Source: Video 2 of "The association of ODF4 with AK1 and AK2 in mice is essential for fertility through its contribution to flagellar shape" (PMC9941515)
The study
ODF4 is a protein of the outer dense fibers, which run along the sperm flagellum around the axoneme. Its function was unclear, so the authors deleted Odf4 in mice with CRISPR/Cas9 and examined fertility, sperm shape, sperm movement and energy metabolism.

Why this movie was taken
It accompanies the motility analysis of sperm from the cauda epididymis. The label in the frames reads Odf4-/- (homozygous null); Video 1 is the matching Odf4+/+ control. It is a single panel of live, apparently unstained sperm in transmitted light, in greyscale with no fluorescent marker. In the paper's terms, a mouse sperm has a head (about 7 µm long), a midpiece (the proximal flagellum, about 22 µm) and a principal piece (the distal flagellum). No clock or scale bar is visible in the frames supplied. The frame rate, medium and capacitation state are not stated for this clip. The paper does not identify the curved dark border at the bottom.

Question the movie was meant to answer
How do sperm lacking ODF4 move, what does each part of the cell do, and in which direction, if any, do they travel?

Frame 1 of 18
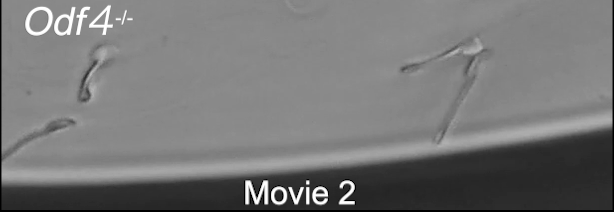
These are live mouse sperm from the cauda epididymis that lack ODF4. Each cell has a head carrying the DNA, a midpiece wrapped in mitochondria and a long principal piece sheathed for much of its length by a fibrous sheath. Normally, dynein motors slide the axonemal microtubules to send bends along the tail toward its tip, pushing the cell head first. The outer dense fibers stiffen the axoneme and help shape those bends. The movie asks what happens to the beat, and to the direction of travel, without ODF4.

The cells already look folded. On the right, two cells meet at an acute angle: a broad pale body on one and a dark, flattened body on the other are probably their heads, and from each a slender shaft runs away to a small swollen tip with no tail in focus beyond it. The upper-left cell has the same plan, and a third shaft leaves the field behind the lower-left head. A shaft of about two head lengths suits a midpiece, so the swollen tip may be a hairpin near the midpiece–principal piece junction, perhaps holding retained cytoplasm. An alternative is that the tails simply continue out of focus. One frame cannot show which segments beat or whether any cell travels.

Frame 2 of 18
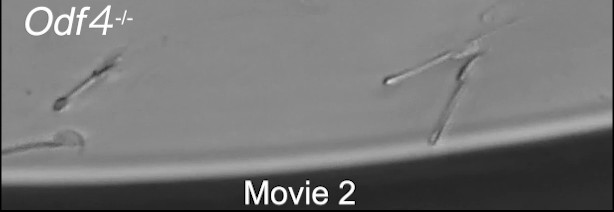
The sperm are active, and their heads now show how they are folded. The upper-left cell's broad, pale head turns edge-on into a dark sliver, while the head below it changes from a thin profile to a broad, hook-rimmed face. Mouse heads are flat, so both cells have probably rolled about their long axes.

This supports reading the small swollen tips as hairpin bends rather than heads, since the flat, rolling heads sit at the other ends of the shafts. The shaft between tip and head is about two to three head lengths, roughly a midpiece, which puts the bend near the midpiece–principal piece junction. A faint flagellum extending past the heads on the right fits a doubled-back principal piece.

The left-pointing cell on the right shifts along its own shaft, bend leading, by more than half a head length, with its bend and head both moving and little change of angle. That hints at bend-first travel. The upper-left cell's tip also moves outward, but its shaft swings and lengthens in view, so turning or levelling into the focal plane could explain it.

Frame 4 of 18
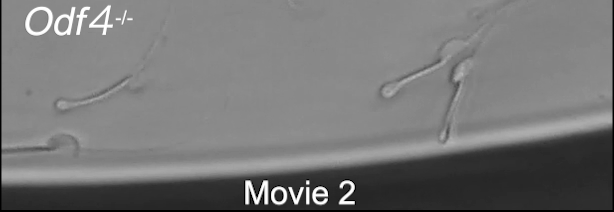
The folded sperm now show their engine: the principal piece doubles back past the head and trails behind it. On the upper-left cell a faint flagellum extends beyond the head and bows, and on the right similar strands run past both heads. A faint line ahead of the hooked lower-left head may be another. This strengthens the hairpin reading, with the swollen tip as the bend. Waves running toward the tail's end would then push the cell bend first, dragging the head behind.

The upper-left shaft, straight before, is now gently curved. Its head has also turned from edge-on toward a broad face, so either the midpiece flexes or a fixed curve has rolled into view. The heads keep rolling elsewhere too: the left-pointing cell's goes from a thin profile to a broad face.

Travel remains unproven. The upper-left tip moves out and then returns. The two right-hand bends mainly swing sideways, although the left-pointing cell's head shifts a little toward its bend. The lower-left head also slips slightly toward its shaft. Both are possible starts of bend-first movement.

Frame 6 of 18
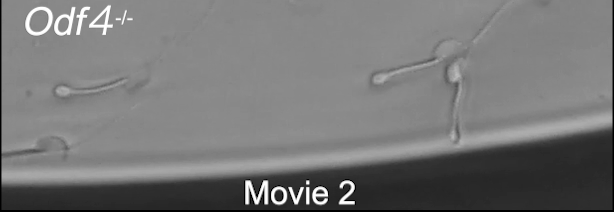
The doubled-back principal pieces are doing most of the beating, and the rest of each folded cell swings with them. The upper-left cell's faint trailing flagellum sweeps sideways past the head while its bend swings broadside, so the cell yaws with no clear bend-first gain. The faint line at the lower-left head also swings, from nearly parallel with the dark border to oblique, keeping its origin at the head. This supports its being that cell's principal piece.

On the right, both shafts rock. The downward-pointing cell's bend and head move in opposite directions, as expected of a body pivoting under an off-axis tail. A faint strand beside its shaft fits the hairpin. The shafts change angle more than shape, so the midpieces are probably fairly stiff here, with only slight curvature.

The lower-left head slips farther toward its shaft, mostly early in the interval, continuing its earlier drift. That favours bend-first travel, but its bend is out of view, and the other cells mostly swing.

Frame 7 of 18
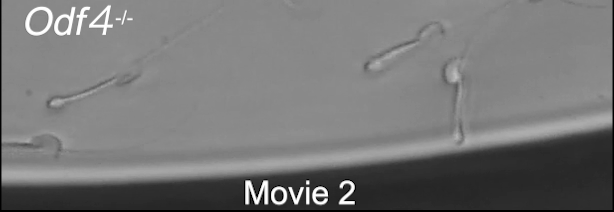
The folded sperm now show net movement as well as swinging, and where it occurs it runs bend first. The upper-left cell's bend and head both shift toward the bend side, by about a third of a head length along the shaft, while the shaft begins to rotate back the opposite way from before. Its principal piece trails past the head in a nearly straight line. The lower-left head slips a little farther toward its shaft, continuing its drift, as its flagellum swings back from oblique to nearly parallel with the border. Both fit a doubled-back principal piece pushing the fold ahead and the head behind, though yaw still contributes.

The left-pointing cell separates from its neighbour, confirming two cells. It moves mostly sideways, its head more than its bend, and the head rolls from a broad face to a hooked profile. The downward-pointing cell hardly shifts although the long strand running from near its head changes curvature, so beating alone does not ensure travel. The shafts again stay nearly straight or gently curved, consistent with midpieces that bend little.

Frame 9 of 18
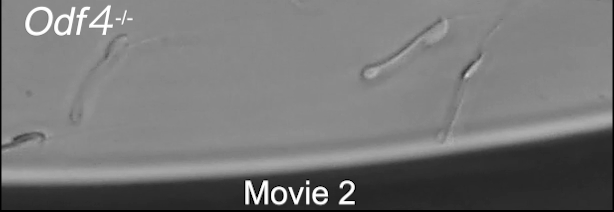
The beating principal pieces now mostly turn and roll the folded sperm, and only one cell makes clear headway. The upper-left cell pivots about its shaft: the bend swings down toward the border while the head swings the other way. Its trailing principal piece goes from nearly in line with the shaft to angled off it, so the shaft probably swings against the beating tail. The bend's earlier gain is therefore lost to yaw. The shaft, nearly straight when the head was edge-on, now bows to the opposite side from its earlier curve, and the head bulges on that new side too. A gently curved body that has rolled half a turn would look like this, though a reversed midpiece bend is possible. The tip resolves as two side-by-side edges, which supports a hairpin, although the cell is also going out of focus.

The downward-pointing cell pivots too, its bend sliding along the border, so its bend is not stuck there. The left-pointing cell's head passes through an edge-on sliver to a broad face on the opposite side, consistent with about half a roll. Only the lower-left head clearly keeps slipping toward its shaft, by about half a head length, sustaining its bend-first drift as it rolls edge-on.

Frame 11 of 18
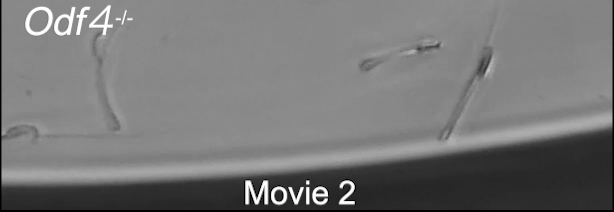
The folded sperm keep turning and rolling more than they advance, and the fold itself is now clearer. The downward-pointing cell's shaft resolves into two parallel strands running from bend to head, as expected if the principal piece doubles back along the midpiece. Its head rolls from edge-on to a broad face and back, and swings sideways while the bend stays almost in place at the border, so contact may briefly act as a pivot.

The upper-left cell continues pivoting in the same direction, its shaft passing through vertical with only a small bend-first shift. The shaft stays gently curved toward the same side, and a pale strand runs alongside it, probably the doubled-back principal piece. The beating tail probably turns a body that itself bends little.

The left-pointing cell rolls edge-on as its shaft swings and looks shorter, probably by tilting out of the focal plane. The lower-left head rolls to its broad, hooked face and slips farther toward its shaft, mostly late, while its trailing flagellum goes from curved to straight. It remains the best case for bend-first travel.

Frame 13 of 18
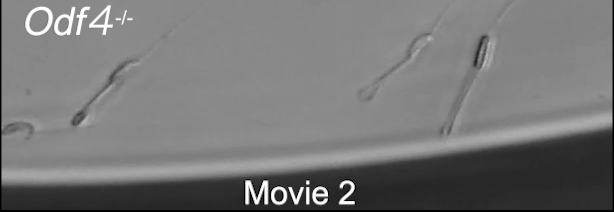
The upper-left sperm now reverses its turn, so its pivoting is a back-and-forth rock rather than continuous rotation. Its bend, which had swung past vertical, sweeps back by about 50° while the head moves the opposite way, until shaft and trailing principal piece lie nearly in line. This is what a stiffish folded body would do if it recoiled from each stroke of the tail, although timing is unknown. Its shaft first keeps its curve beside a broad head, then looks straight as the head rolls to a thin hooked profile, so the midpiece may have straightened or, perhaps more likely, its curve has rolled out of view.

The left-pointing cell swings its bend toward the border around a nearly stationary head, which rolls from edge-on to a broad hooked face. A tail extends clearly beyond that head, strengthening the hairpin reading for this cell.

The downward-pointing cell backs slightly away from the border, head first, probably through rebound or changing thrust, so travel is not uniformly bend first. The lower-left head slips a little more toward its shaft, sustaining its slow bend-first drift.

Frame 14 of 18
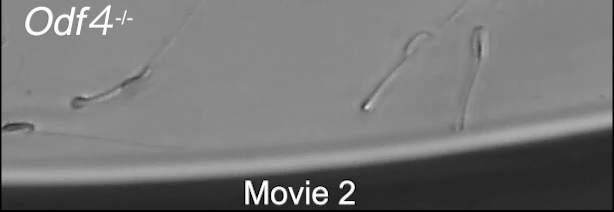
The principal pieces keep steering these folded sperm rather than carrying them forward. The upper-left cell continues its return swing, its bend moving away from the border and its head the opposite way, so the tail that lay nearly in line with the shaft now leaves the head at an angle. Its shaft is gently curved again, but toward the other side from its last clear curve, while the head is still close to edge-on. Rolling of a curved body probably explains much of this; some real flexing of the midpiece, active or passive, remains possible. The bend now has a rounded, ring-like outline, as expected of a loop turned toward us, though retained cytoplasm remains possible.

The left-pointing cell swings its bend farther toward the border around a nearly stationary head. The downward-pointing cell slides its bend along the border and backs off slightly, head first.

The lower-left head rolls edge-on but barely advances, so its bend-first drift pauses. Its long, straight flagellum now clearly trails from the head, strengthening the doubled-back reading.

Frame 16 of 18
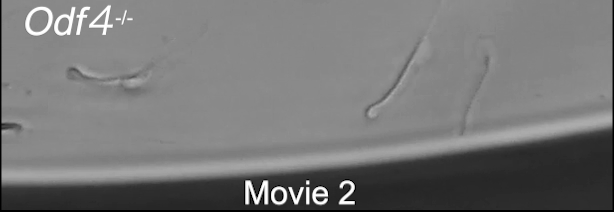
The folded sperm rock on with only modest bending of their midpieces. The upper-left cell keeps turning the same way early in the interval, its bend moving away from the border, then its rotation nearly stops. Its shaft bows by about a tenth of its visible length, little more than at the start, and a broader face of the head comes into view on the convex side. A curved body carried round by rolling would again fit. The left-pointing cell swings upright and partly back, and its nearly straight shaft becomes J-shaped near the bend. Its head rolls from hooked to edge-on to a pale face, so roll may expose some of this curve. Dynein sliding in the midpiece or load from the beating tail could produce the rest.

The lower-left cell resumes its bend-first drift: its head, edge-on at both ends of the interval, slips less than half a head length toward its shaft. The downward-pointing cell's bend slides along the border and back, ending slightly closer to it, which partly undoes its retreat. Travel remains small beside the turning and rolling.

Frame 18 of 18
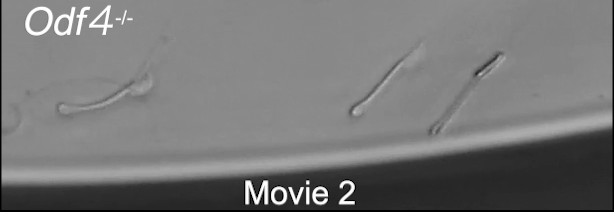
The beating principal pieces redirect these folded sperm once more. The lower-left cell's long flagellum swings from lying near the border to arching toward the upper-left cell, probably a large principal-piece bend. Its head jumps away from the border and partly returns while rolling from edge-on to a broad face, without slipping much farther, so its bend-first drift pauses.

The upper-left cell reverses its rock again: its bend swings back toward the border about a head that shifts less, with the shaft still bowed. The downward-pointing cell pivots as its bend slides along the border. Its head turns edge-on and its shaft again resolves into two parallel strands ending in a forked tip, strong support for the hairpin. The left-pointing cell advances about half a head length, bend first, with some turning.

Overall, these *Odf4*-null sperm beat actively, but the folded tail yields mostly rocking and rolling, with slow, intermittent bend-first travel. This clip alone cannot show how losing ODF4 causes the fold.

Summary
Dynein in a sperm's axoneme bends the tail, normally driving the cell head first. These *Odf4*-null sperm are folded: a slender shaft, probably the midpiece, ends in a swollen bend, and the principal piece doubles back past the head. Faint trailing tails support this in frames 3–15, and paired strands do in frames 11 and 18. Waves running toward the tail's end would push the bend ahead.

The principal pieces swung throughout. The upper-left cell rocked back and forth through roughly 60–110°, reversing near frames 6, 11 and 16, with almost no net travel. Its shaft bowed by no more than about a tenth of its length; the bow changed sides (frames 6 to 9, 12 to 14) along with the side on which the head bulged, so a gently curved body rolling explains much of it. The downward-pointing cell rocked through about 20–30° with its bend near the border and backed off, head first, around frames 13–14. The lower-left head slipped about two head lengths toward its shaft. The left-pointing cell's bend and head both moved about two head lengths toward the bend side.

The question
Largely answered for direction. The sperm are motile but bent. The principal piece does most of the visible beating and trails behind the head (frames 6, 9, 14); the midpiece leads as a weakly bending shaft, and the head is carried at the rear, rolling. Net travel, where present, is bend first: clearest in the left-pointing and lower-left cells. The lower-left bend is out of view, so its direction rests on its head and tail. The other two mainly rock. In the matching *Odf4*+/+ clip (Video 1), an unfolded cell swims head first by many head lengths, its midpiece curling into deep C-shapes (its frames 4–5); the two clips' timing may differ. A second null clip (Video 6) again shows folded cells, one drifting bend first. Four cells and missing timing prevent measuring speed or beat frequency, and this clip cannot show how ODF4 loss causes folding.

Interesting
1. The bend is swollen, sometimes ring-like or forked (frames 4, 14, 18), as if membrane or retained cytoplasm held the loop. In the companion detergent (Triton) clips, null tails are opened to a wide angle (Video 8) and, when reactivated, beat unfolded (Video 10), which fits a membrane-held fold. In *Slc22a14*-null mice, hairpins arise in the cauda and are partly relieved by high osmolality or Triton, pointing to swelling (PMC5095606). Whether ODF4 loss acts that way is a guess; membrane dye, electron microscopy and an osmolality series on *Odf4*-null caput and cauda sperm would test it.

2. Heads keep rolling despite the fold (frames 6, 9, 11). Normal mouse sperm roll in step with the beat (PMC4354980), so the mutant beat probably remains three-dimensional. I am fairly confident of the rolling, less of the cause. High-speed three-dimensional imaging would also show whether the midpiece itself bends or only rolls.

3. The rocking may be recoil: a stiffish folded shaft swinging against each stroke of the tail. Reversals in the upper-left, downward-pointing and left-pointing cells fall close together near frames 11 and 15–16, which might be shared beat rate, fluid coupling or chance, or an effect of sparse sampling. My confidence is low. Fast imaging of isolated and paired cells, timing shaft angle against tail waves, would separate these.

